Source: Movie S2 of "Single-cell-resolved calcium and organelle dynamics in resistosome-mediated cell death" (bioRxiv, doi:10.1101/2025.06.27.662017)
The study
The authors use a copper-inducible system in Nicotiana benthamiana leaves to switch on a pathogen effector (AVRblb2), which is sensed by the immune receptor Rpi-blb2 and activates the helper receptor NRC4. They then film single leaf cells live by confocal microscopy.

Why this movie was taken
To compare NRC4 with the cytosol during activation. Leaves transiently express Rpi-blb2, inducible AVRblb2, NRC4(3A)-GFP (an L9A/V10A/L14A variant, labelled NRC4AAA-GFP) and cytosolic mRFP; the plants are probably nrc2/3/4 knockouts, as in the related experiments. Copper is infiltrated two days after agroinfiltration and leaf discs are imaged soon after, with focus near the cell periphery. Three panels, left to right: cyt-mRFP (magenta, cytosol), NRC4AAA-GFP (yellow), merge. The printed clock runs from 00:00:00 to 01:04:05, apparently h:min:s, about 13 s per distinct frame; its zero relative to copper is not stated. Scale bar 10 µm.

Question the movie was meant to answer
How do the distribution and movement of NRC4(3A)-GFP and of the cytosol compare over time after effector induction?

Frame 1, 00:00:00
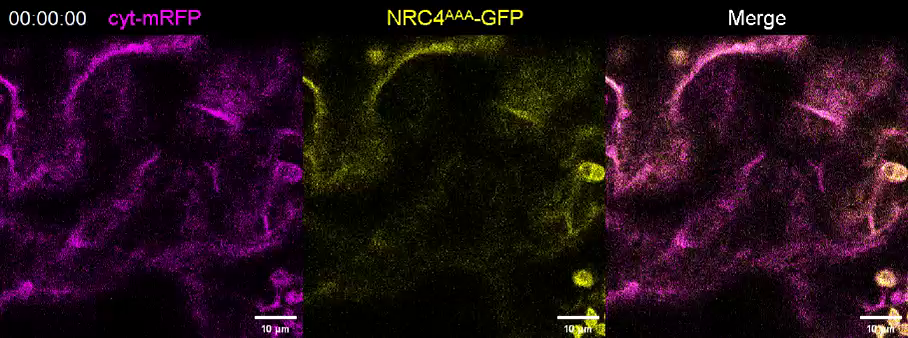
These are leaf cells, probably pavement cells of the epidermis, in which a large vacuole presses the cytoplasm into a thin layer under the plasma membrane, crossed by strands that actin and myosin normally keep streaming. Free mRFP marks that cytosol. Rpi-blb2 is the sensor for AVRblb2 and, once triggered, it switches on the helper NRC4. Work on related helpers indicates that NRC4 then assembles into a resistosome that inserts its N-terminal helices into the plasma membrane, admits calcium and kills the cell. The L9A/V10A/L14A changes lie in that N-terminal helix and are expected to block killing while permitting assembly, so the receptor's relocation can be followed in a living cell.

NRC4 looks mostly resting here. It is diffuse and follows mRFP along the curved cortical cytoplasm, the thin strands and the hazy sheets where the focal plane grazes the cell surface, with no convincing membrane puncta, although the signal is noisy enough to hide small ones. The strands in the middle carry mRFP but little NRC4, perhaps because transient expression varies between cells. The round bodies a few micrometres wide at the right edge are probably chloroplasts, whose autofluorescence may contribute to their brightness, so I would not count them as NRC4 clusters.

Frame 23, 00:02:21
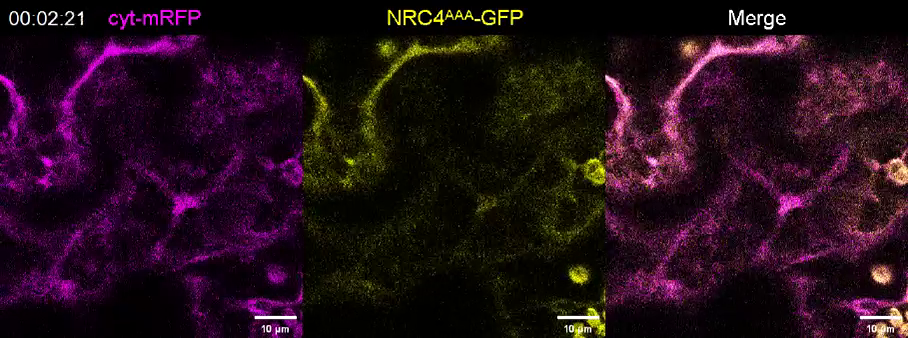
The cells are alive and streaming vigorously. Cytoplasmic strands redraw within tens of seconds: in the middle cell, cytosol gathers from about 00:01:36 into a node that now sends out several arms, while the looped strands in the lobe at upper right form, shift and give way to a diffuse sheet. Actin and myosin probably drive this, with small focus shifts adding to the apparent change. Such movement needs ATP and usually stalls when cytosolic calcium stays high, so these cells show no sign of collapse.

NRC4 travels with the cytosol. It reshapes along with mRFP in the loops and the curved cortical layer, and the new node carries a faint NRC4 signal, so that cell probably just expresses less of it. A small bright NRC4 spot in the left lobe at 00:01:55, and another nearby now, both coincide with mRFP clumps. They are therefore better read as locally thick cytoplasm than as resistosome puncta, which should stand out from the cytosol and stay at the membrane.

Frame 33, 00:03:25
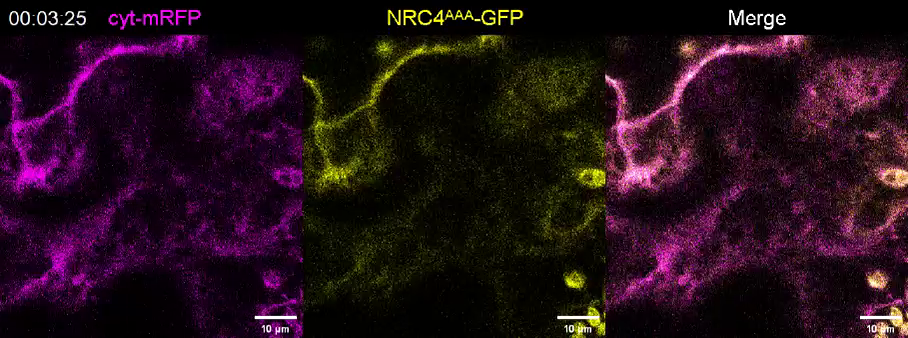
Streaming continues at full pace, and NRC4 is still carried along with the cytosol. The node in the middle cell dissolves within about 13 s of the previous frame. From about 00:02:53 cytosol gathers instead toward the lower left of that cell, in a broad tapering band that persists to 00:03:25. Such quick turnover suggests that myosin is still hauling organelles and bulk cytoplasm along actin bundles that are being rearranged, although a strand can also vanish by slipping out of focus.

In the left lobe, short strands appear at 00:03:12. By 00:03:25 a thin bridge spans the lobe's neck and cytoplasm has pooled at its far end. NRC4 brightens in both places, but mRFP does too, so this is thicker cytoplasm rather than recruitment of the receptor. The brief spots here and in the upper-right lobe also match mRFP. NRC4 therefore shows no detectable move to the membrane yet.

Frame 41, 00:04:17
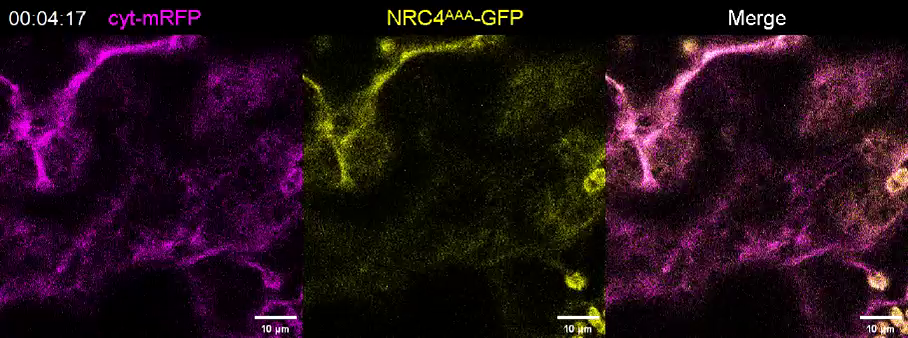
The cells keep rebuilding their strand network within seconds, so the transport machinery still works. In the left lobe, the cytoplasm pooled at the far end drains away between 00:03:32 and 00:03:57 as its supply strand swings sideways. A new strand then appears by 00:04:10 and thickens by 00:04:17, running from a node at the neck to a small foot at the lobe's tip. Probably actin bundles slide and merge here while myosin hauls cytoplasm along them, with the vacuole yielding around them.

In the middle cell, the lower-left band thins while cytosol collects further along the lower edge. By 00:04:17 a strand from there reaches a probable chloroplast, perhaps its tether.

NRC4 follows mRFP through the whole lobe rearrangement. Small NRC4 beads on the neck strand at 00:04:10 also carry mRFP and are gone about 6 s later, which fits moving cytoplasm better than membrane-anchored resistosomes. NRC4 remains faint in the middle cell's new strand.

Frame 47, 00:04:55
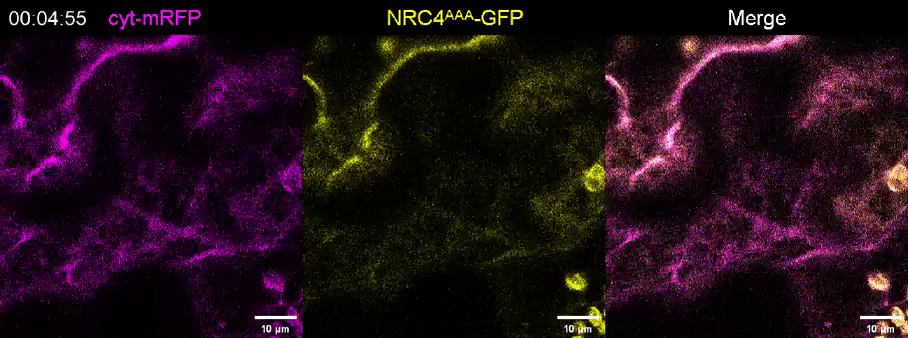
The cells still route their cytoplasm freely. In the left lobe, the strand to the tip thins at 00:04:23 and is interrupted by 00:04:30. The lobe is briefly patchy, then by 00:04:42 a new strand reaches the tip from the left side of the neck, while cytoplasm gathers in a bright clump on the right. The two routes meet in a V at 00:04:49. By 00:04:55 the left arm has largely gone and the line runs from the right cortical layer through the clump to the tip. Probably myosin-driven flow switches between actin tracks as they slide and rebundle.

NRC4 makes the same switch. The clump is its brightest spot in the lobe, but mRFP is equally concentrated there and both change shape together, so it is still thick cytoplasm rather than membrane recruitment.

The middle cell redraws its mesh, and its lower-edge strand now carries faint NRC4. The strand to the probable chloroplast leaves view by 00:04:36 without the body moving, which weakens my tether suggestion.

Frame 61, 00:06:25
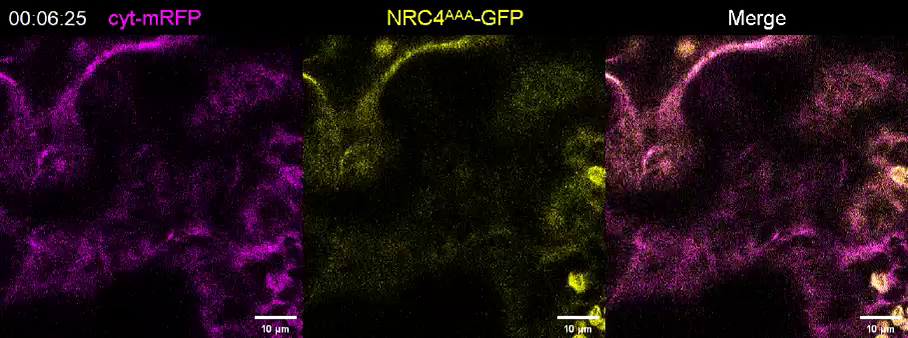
The cells keep streaming, but the left lobe's strand loses its link to the neck. By 00:05:08 the strand kinks around a small loop at the right of the neck, and by 00:05:27 only a zigzag piece remains near the tip. That piece is a hook at 00:05:40, is branched at 00:05:53 and is a short curved strand by 00:06:25, while diffuse cytosol fills the neck. Probably the actin track lost its hold on the neck's cortex and its cytoplasm spread back into the cortical layer. The broader, softer layer there could also mean that focus now grazes the surface more.

The middle cell's mesh likewise softens into a sheet, though a short strand still forms and swings along its right side from 00:05:53. Cytosol also loops around the probable chloroplasts at the right edge by 00:06:25.

NRC4 copies the lobe's strand at each stage and joins the diffuse pool, and its right-edge loops have mRFP counterparts. There is still no sign of membrane-anchored receptor that stays behind when cytosol leaves.

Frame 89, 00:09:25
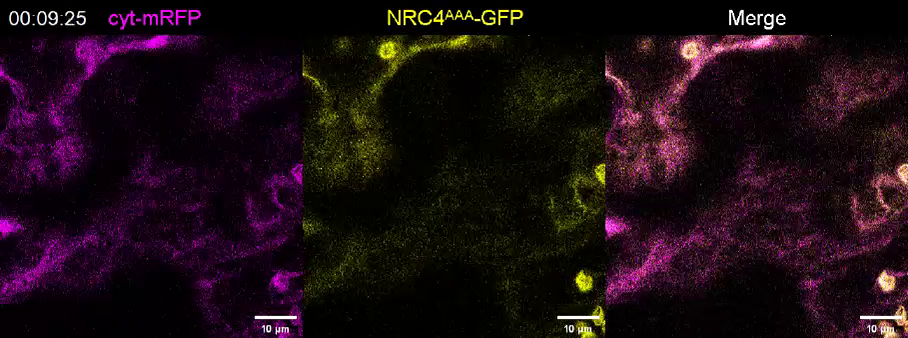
The cells are still streaming hard, and the middle cell now rebuilds its strands on a larger scale. A branched strand crosses it by 00:06:57, cytosol pools at its lower left by 00:07:23, and a loop several micrometres wide then forms in its upper part, splits into several strands by 00:08:27 and disperses into a sheet by 00:09:25. Probably actin bundles repeatedly gather and release the cytoplasm around pockets of vacuole. The left lobe regains its link to the neck by 00:06:57, so that loss was temporary.

A thin strand reaches the lower-right probable chloroplast at 00:08:27–00:08:53, then fades as the body shifts by a micrometre or two, so a brief tether is possible again.

NRC4 still moves with mRFP, faintly even in the middle cell's loop. The new NRC4 ring beside the upper cortical layer replaces a blurred body and is probably a chloroplast entering focus, with autofluorescence or surrounding cytosol brightening its rim, rather than a resistosome cluster.

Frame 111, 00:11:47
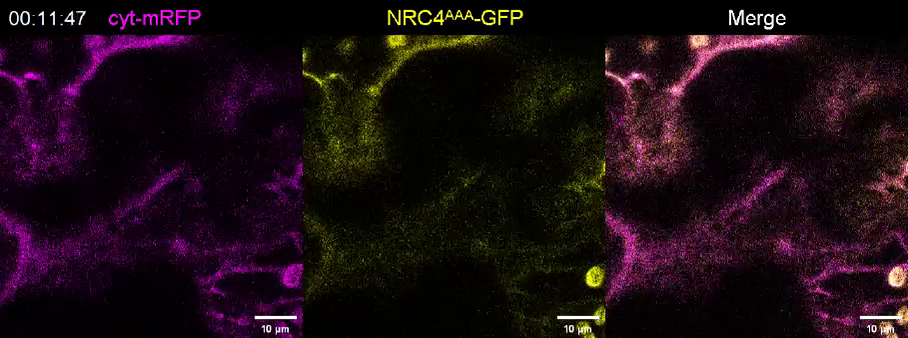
The cells still stream, and the middle cell shifts from a diffuse sheet back to long, well-defined tracks. Its lower-left band breaks up by 00:10:10. A strand crosses the cell at 00:11:02, and by 00:11:47 there is a straight diagonal strand about 20 µm long plus a smooth curved layer at the left edge. Actin bundles probably coalesce and draw cytoplasm into fewer channels, although the sharper curved layer could partly reflect focus.

Forked strands also build up around the lower-right probable chloroplast from 00:11:02 and reach it by 00:11:47, as the body drifts 2–3 µm to the right. This again fits tethering or hauling, but does not prove it. In the left lobe, the cytosol stays mostly a sheet, while a thin bridge spans the neck by 00:11:21.

NRC4 follows mRFP in the bridge, in the right-edge strands and faintly in the diagonal. The NRC4 ring moves largely out of view by 00:11:47, as a mobile organelle could. Membrane recruitment is still not detectable.

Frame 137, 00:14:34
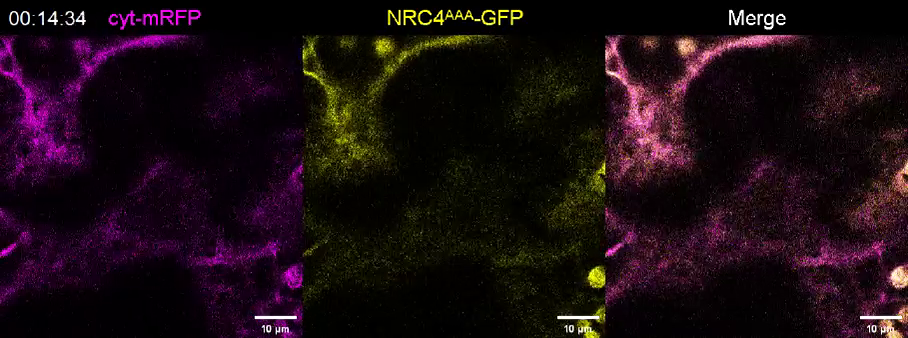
The cells still stream, and NRC4 still moves with the cytosol. In the middle cell, the long diagonal strand breaks up within about 30 s. Cytosol then gathers into an arched loop roughly 10 µm wide at 00:13:10, which opens out by 00:13:36. A diagonal band returns by 00:14:08 and fades again, while a strand strengthens along the lower right. Actin bundles therefore probably keep re-forming along similar paths instead of settling into fixed tracks.

In the left lobe, cytoplasm bridges the neck by 00:13:36 and extends inward as a short strand by 00:14:08. By 00:14:34 the even sheet has condensed into a coarse mesh, perhaps as bundles draw cytoplasm together. NRC4 condenses with mRFP, and also faintly marks the middle cell's loop.

A tiny NRC4 spot without mRFP appears at the middle cell's upper margin at 00:13:36 and is absent by 00:14:08, when an equally isolated mRFP speck appears elsewhere. Such single sightings could be noise or fast-moving bodies, so they do not yet show resistosome assembly.

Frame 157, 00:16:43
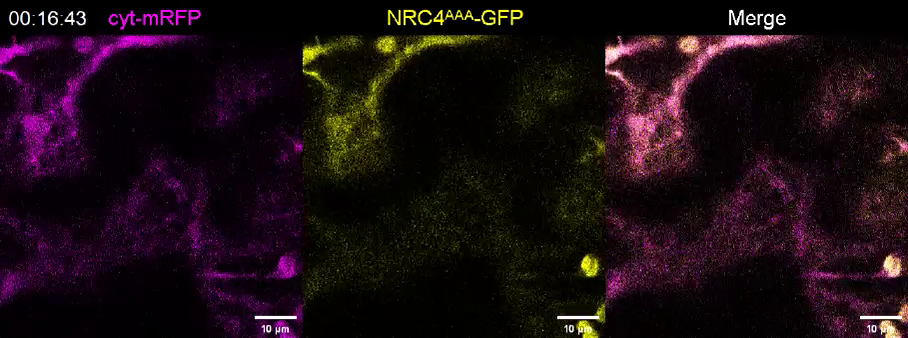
The cells are still streaming, and the left lobe reroutes its cytoplasm several times. A thick bridge joins both sides of the neck at 00:15:19. By 00:15:38 it has tilted and cytosol is pooling along the lobe's left side, and at 00:15:58 a continuous band feeds from the right cortical layer to a pool at the tip. That pool has spread out by 00:16:23, and cytoplasm collects nearer the lobe's centre and left side. Myosin-driven flow probably follows actin bundles that attach to the cortex only briefly.

The lower-right probable chloroplast moves 2–3 µm up and inward by 00:15:19, as a thick strand reaches it. It then stays put while the strand shrinks, and a thin strand reaches it again at 00:16:43. The strand may therefore help move the organelle, but is not needed continuously to hold it. The middle cell also rebuilds a strand along its right margin.

NRC4 follows mRFP through the bridge, band and pool. Small beads in the lobe carry both markers, so membrane recruitment remains undetected.

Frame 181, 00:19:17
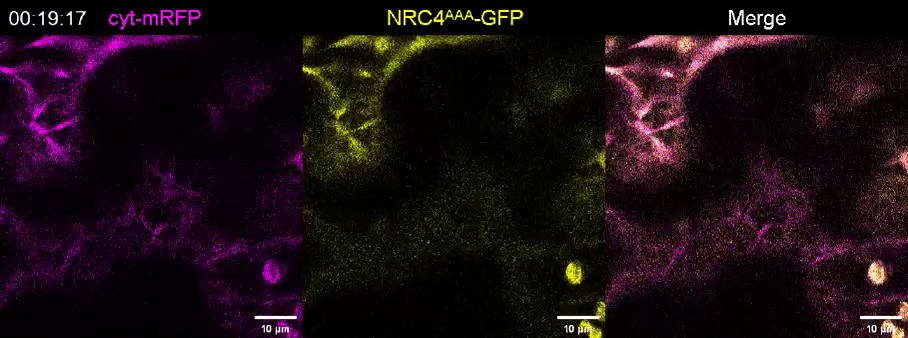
The cells still stream, but in the middle cell the first trace of NRC4 parts from the cytosol. From about 00:17:47 one NRC4 dot, no wider than the optical limit, holds its place in the lower central part of the cell while mRFP around it rearranges. For a given swing in mRFP, NRC4 in this cell also swings roughly a fifth less than at the start. A cluster anchored to the plasma membrane would do this, although one dot is thin evidence. The cell's cytosol meanwhile forms a node by 00:18:00, then a small branched ring that fades, which NRC4 still echoes faintly.

The left lobe switches from a diffuse layer back to bundled strands. By 00:18:00 cytosol has cleared from a pocket about 3 µm wide, probably vacuole, and gathered into a forked strand at the tip. A thick strand then runs in from the right cortical layer, but by 00:18:51 the main track comes from the left of the neck. Actin bundles probably re-form and change their cortical anchors. NRC4 matches mRFP in each strand and in the bright neck spot, so it still looks soluble there.

The lower-right probable chloroplast moves about 4 µm inward, roughly along the earlier strand's path.

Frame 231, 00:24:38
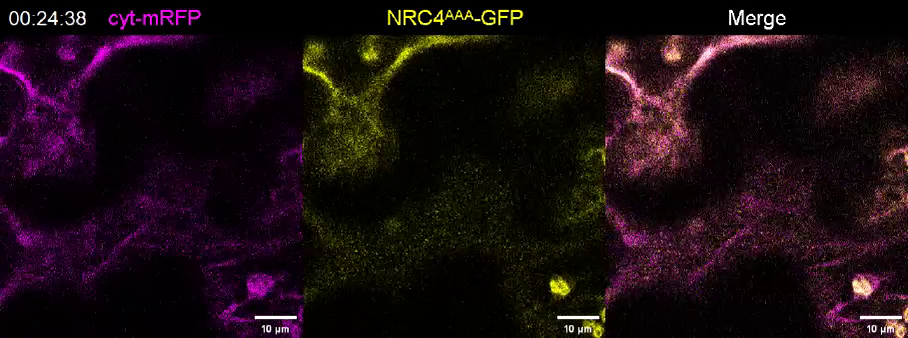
The middle cell now builds stationary NRC4 dots while its cytosol keeps streaming. The first dot has not left its place, and others join it from about 00:21, until roughly 25 are distinct by 00:24:38 in a visible patch of about 650 µm². Most of those seen at 00:23 are still there two minutes later. mRFP shows no matching dots as it gathers a loop with one straight edge, keeps only a straight strand by 00:23:47, then forms a diagonal one. NRC4's swings with mRFP there fall to about two thirds of their starting size, so soluble receptor is probably being captured at the plasma membrane, perhaps as resistosomes.

The left lobe shows no such change. Its forked strands loosen into a mesh, cytosol rings a pocket about 4 µm wide by 00:22:49, and by 00:24:38 it is mostly a sheet again. NRC4 follows mRFP through all of this.

The lower-right probable chloroplast rests until about 00:22, then moves roughly 5 µm down and left, toward a strand beside it at 00:24:38. A faint NRC4 spot at the middle cell's upper-left margin is a few micrometres wide and drifts about 5 µm within three minutes, so it is probably a plastid and not a cluster.

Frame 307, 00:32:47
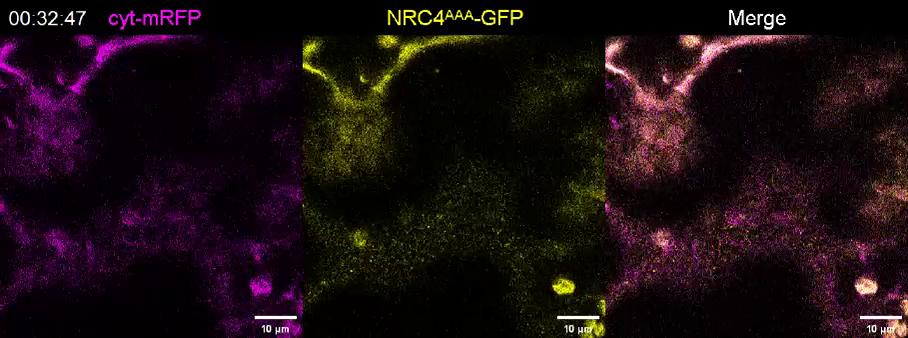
The middle cell keeps adding stationary NRC4 dots, from about 25 to about 70 in the same patch by 00:32:47. They are spread over the whole visible cortex and stay put as mRFP forms a mesh, a diagonal strand and then a sheet. For a given swing in mRFP, NRC4 there now swings less than half as much as at the start. NRC4's average brightness in the cell has risen by about a third since 00:15 with mRFP nearly steady, so the dots are not explained by a shift of focus alone. Receptor is probably leaving the soluble pool and clustering at the plasma membrane, as activated NRC2 does in related work (PMC9975940).

The cells show no sign of death. The left lobe goes through another bundling cycle: a neck bridge and zigzag strand at 00:27:19, short strands at 00:28:43, a small node at 00:30:06 and a sheet by 00:32:47. NRC4 follows mRFP in each.

The larger NRC4 body in the middle cell drifts about 10 µm left and down by 00:28:43, then mostly rests, with an mRFP rim at 00:31:23, so it is probably a chloroplast. A tiny speck beyond the upper cortical layer keeps its place from 00:31:23 and later shows mRFP, which sets it apart from the dots.

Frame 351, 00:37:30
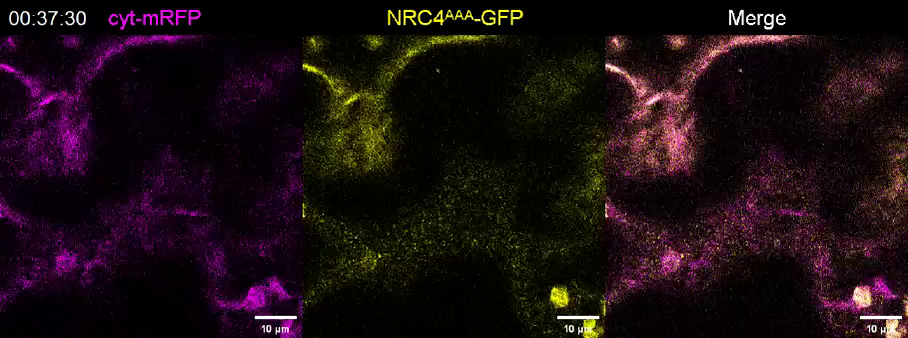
The middle cell's NRC4 is now largely uncoupled from its cytosol. It carries about 80 stationary dots in the same patch by 00:37:30, and individual dots can be followed: one stands where it first appeared about 14 minutes ago, apart from a slow drift of the whole specimen. mRFP meanwhile forms thin branched strands at 00:34:24, one long strand at 00:35:54 and a ring about 5 µm wide at 00:36:45, and NRC4 copies little of them. Its swings with mRFP are down to about 40% of their starting size, so some soluble receptor remains. Stationary dots on a cortex whose cytosol is streaming are best explained by receptor clusters held at the plasma membrane.

In the left lobe, NRC4 still follows mRFP: a diagonal band at 00:33:32, a neck bridge with a side branch at 00:35:09, a softer phase, then another bridge by 00:37:30. Most receptor there still looks soluble.

Cytosol gathers beside the lower-right probable chloroplast by 00:37:30 with little NRC4, while the body stays bright, which strengthens the autofluorescence reading. The speck beyond the upper cortical layer has not moved and carries both signals, so it probably is not a resistosome.

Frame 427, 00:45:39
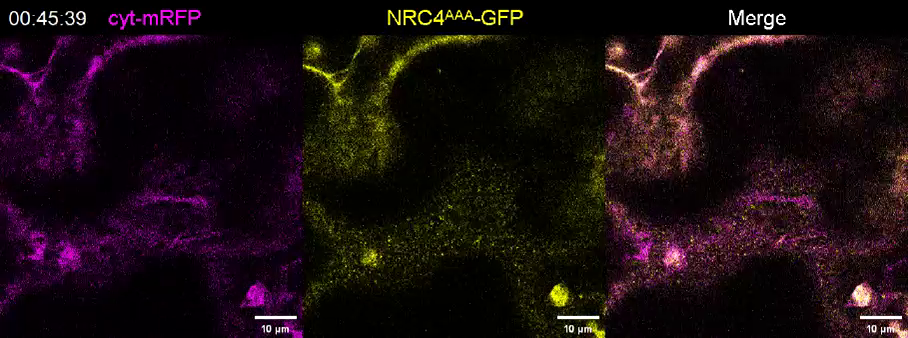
The middle cell holds its NRC4 in a dense field of stationary dots, about 90 in the same patch, and the rapid build-up is slowing. Of the dots distinct near 00:38, about half are still detectable five minutes later in the same places, once the specimen's small drift is allowed for, against one in ten expected by chance. The rest fade or sink into noise, so clusters may turn over. Meanwhile mRFP forms a small arc, a ring by 00:44:15 and then a strand about 15 µm long, none clearly copied by NRC4. These are probably receptor assemblies at the plasma membrane, in keeping with the finding that Rpi-blb2 drives this variant to oligomerize (PMC9975940), although the movie cannot show what each dot is made of.

The left lobe behaves as if its NRC4 were mostly soluble: both markers share a central clump, then strands that switch from the left of the neck to the right and back, before spreading into a sheet. The two cells may differ in receptor level or activation timing.

A cytosol loop beside the lower-right probable chloroplast disappears by 00:40:11 while the body barely moves. Continued streaming shows that the cells remain alive, as expected if NRC4(3A) cannot kill.

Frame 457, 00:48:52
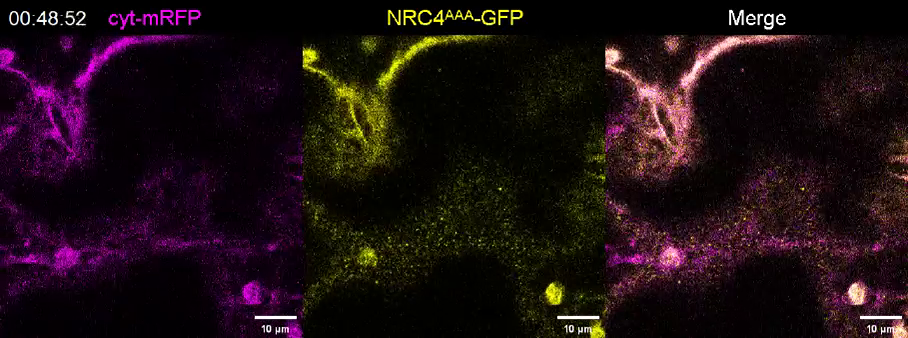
The middle cell's NRC4 dots stay put while its cytosol moves beneath them. The 15 µm mRFP strand shrinks to a short piece by 00:46:11 and is gone by 00:46:43, then a loose mesh spreads into a sheet, and bright cytosolic bars form beside the left probable chloroplast. NRC4 copies none of this clearly. One dot near the upper right margin, in place since about 00:41, brightens by 00:48:52, as a growing cluster might. The dots number about 95, hardly more than before, and NRC4's remaining swings with mRFP are about a third of their starting size. Most of the receptor that can be captured may therefore already sit at the membrane, with a small soluble pool left.

In the left lobe, NRC4 still travels with mRFP. A strand from the right cortical layer dissolves into a sheet, bands then line both sides, and by 00:48:52 a thin strand runs from the neck's left toward the tip beside a slit of probable vacuole. Both markers show the strand and the slit, so most NRC4 there looks soluble, and transport continues.

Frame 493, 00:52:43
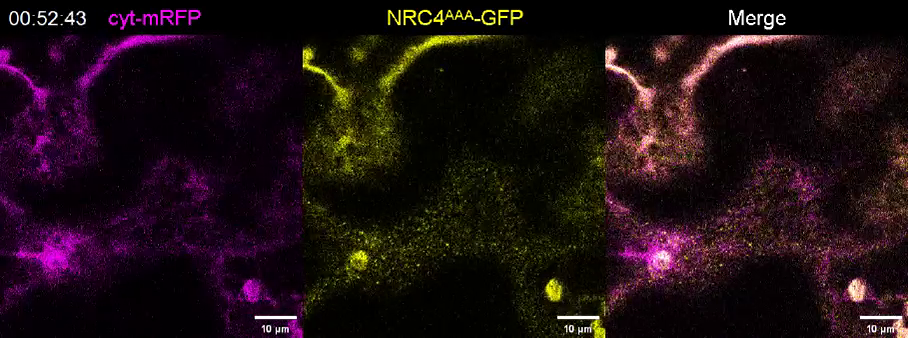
The middle cell now shows how little of its NRC4 is soluble. Cytosol thickens around the left probable chloroplast from about 00:50:47 and forms a bright halo by 00:52:43. To the left of the body, mRFP reaches about twice its level of ten minutes earlier, yet NRC4 there hardly changes. On other sides a second round body and the glow of the first make the comparison unsafe. The roughly 100 stationary dots persist across the cortex, which fits receptor held at the plasma membrane.

The same cell keeps streaming: mRFP draws into a branched loop at 00:50:09, diagonal strands at 00:50:47 and a hazy ring at 00:51:26, then disperses. NRC4 copies none of these clearly. The chloroplast moves about 2 µm left as the halo starts to build, then stays put, perhaps because actin gathers cytoplasm around it.

In the left lobe, the vacuolar slit closes by 00:49:30. A short strand at 00:51:26 then breaks into clumps, and NRC4 matches mRFP throughout, so it still looks mostly soluble there.

